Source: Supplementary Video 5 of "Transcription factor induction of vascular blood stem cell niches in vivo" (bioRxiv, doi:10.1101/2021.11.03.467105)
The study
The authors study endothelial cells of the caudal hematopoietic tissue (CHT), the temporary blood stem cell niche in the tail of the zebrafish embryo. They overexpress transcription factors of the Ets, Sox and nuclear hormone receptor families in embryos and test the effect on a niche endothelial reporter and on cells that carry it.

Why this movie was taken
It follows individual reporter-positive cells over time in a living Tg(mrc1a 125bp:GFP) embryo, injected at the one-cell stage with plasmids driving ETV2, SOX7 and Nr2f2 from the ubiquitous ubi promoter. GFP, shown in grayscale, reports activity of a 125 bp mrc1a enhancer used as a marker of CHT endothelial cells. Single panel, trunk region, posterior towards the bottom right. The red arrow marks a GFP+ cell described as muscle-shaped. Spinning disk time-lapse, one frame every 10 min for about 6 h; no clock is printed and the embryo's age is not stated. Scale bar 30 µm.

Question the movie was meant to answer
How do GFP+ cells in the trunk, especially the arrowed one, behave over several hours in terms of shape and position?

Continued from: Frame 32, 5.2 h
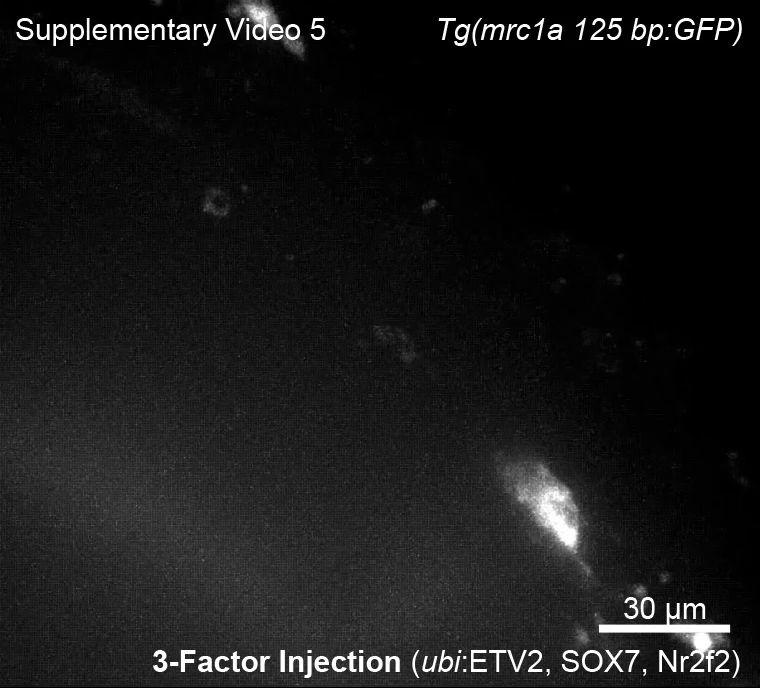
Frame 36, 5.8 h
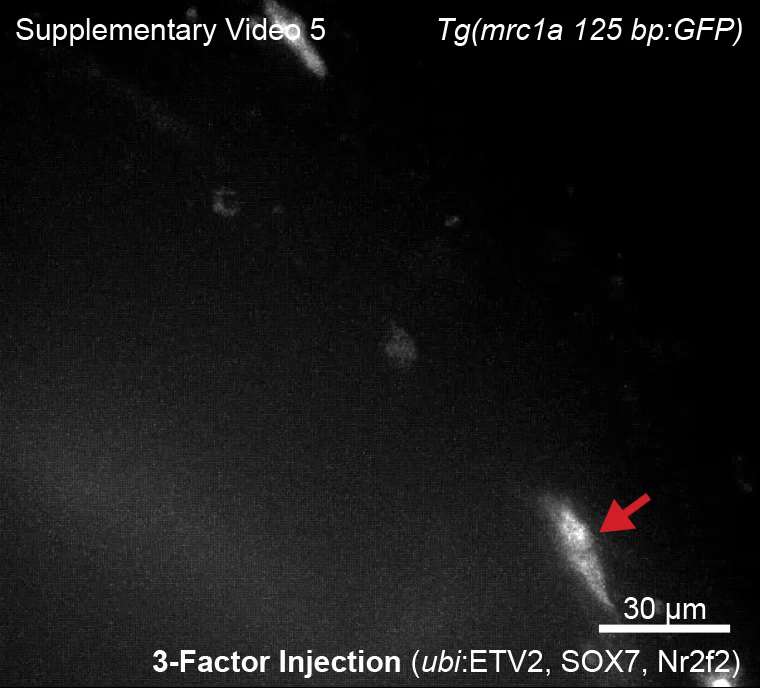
The arrowed cell completes another crawling cycle: its front reaches ahead first, then its rear catches up. In the first 10 minutes its leading process becomes a slender extension about 11 µm long, its tip gaining about 5 µm. The rear draws in roughly 10 µm over 40 minutes, most of it in the first 20, against about 2 µm of shared drift. The body narrows and tapers into the process, leaving a spindle about 31 µm long, probably as actin protrusion is followed by rear contraction.

GFP dims and its peak now lies mid-body, so the bright front I used as evidence of polarity was transient; a thinner front, bleaching or defocus could explain this.

The anterior second cell's tip gains about 4 µm more. The wandering dim body rounds up and stays put, while puncta near the arrowed cell's front disappear, through clearance or defocus.

Repeated posterior advance and remodelling argue against an anchored muscle fibre, but do not establish endothelial fate or origin.

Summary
The injected factors are meant to activate the mrc1a enhancer in scattered cells that receive enough plasmid. GFP reports that activity, not fate. At 0.0 h the arrowed GFP+ structure is a spindle about 60 µm long, muscle-like in shape, but a seam at mid-length suggests two cells end to end, the arrowed one posterior. The spindle lengthens to about 80 µm by 0.3 h, then moves posteriorly by repeated front protrusion with the rear following, probably driven by actin and actomyosin. By 1.3 h the brighter anterior cell seems to slide over its partner; it blebs from 1.5 h and fragments, probably by apoptosis, its last strand breaking up by 3.5 h. Meanwhile the arrowed cell's front holds two exploratory arms from 1.3 to 2.0 h and has kept one by 2.7 h. Its body, about 32 µm long, nearly stalls around 3.5 h. The posterior neighbour extends, pulls back and has fallen apart by 4.3 h, probably also by apoptosis. The arrowed cell resumes crawling by 5.2 h and ends as a spindle about 31 µm long. Small round GFP+ bodies move independently, perhaps in phagocytes.

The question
The movie answers the shape and position question clearly for the arrowed cell, and partly for other GFP+ cells. From 0.0 to 5.8 h its front advances roughly 70–75 µm posteriorly after subtracting about 25 µm of shared drift, while its outline goes from spindle to branched to compact and back to a spindle. Much of the shortening of the original spindle is probably loss of the anterior cell rather than contraction. The 0.3–1.3 h frames show extension with the rear following, 1.7–2.7 h arm selection, and 5.2–5.8 h renewed crawling. An anchored fibre should not do this. Two other GFP+ cells, one on each side of the arrowed cell, probably die. Muscle origin, endothelial fate and dependence on the factors remain unshown here: there is no lineage marker or uninjected comparison. Elsewhere, Etv2-converted fast muscle fibres form vacuoles, extend processes and sometimes die [PMC3708712], a sequence that resembles this one.

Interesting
1. Neighbouring GFP+ cells meet opposite fates: bright material behind the arrowed cell blebs from 1.5 h and the posterior cell breaks up between 3.5 and 4.3 h, while the arrowed cell keeps migrating. Factor dose or balance may decide between survival and death, but this is a guess. I am fairly confident that the rear material was a second cell, though a shed tail is not excluded. Mosaic membrane and nuclear labels with a live caspase reporter, and tagged factors to read dose, would test both points.

2. Round GFP+ bodies travel far and unevenly after 2.7 h, and some debris fades. One carries a bright core beside a dim crescent from the start, so its core predates the deaths seen here. Macrophages may be clearing fragments of GFP+ cells. I am moderately confident that the bodies move independently, but less so that they are phagocytes. An mpeg1 reporter, or macrophage depletion, would test this.

3. The arrowed cell moves persistently posteriorly, and another cell anterior to it extends its tip the same way (5.2–5.8 h). They may follow a tissue track or a guidance cue such as Vegf. Direction is clear for one cell; the cue is a guess. Imaging alongside vessel and muscle reporters, tracking more cells and blocking Vegf receptors would help.

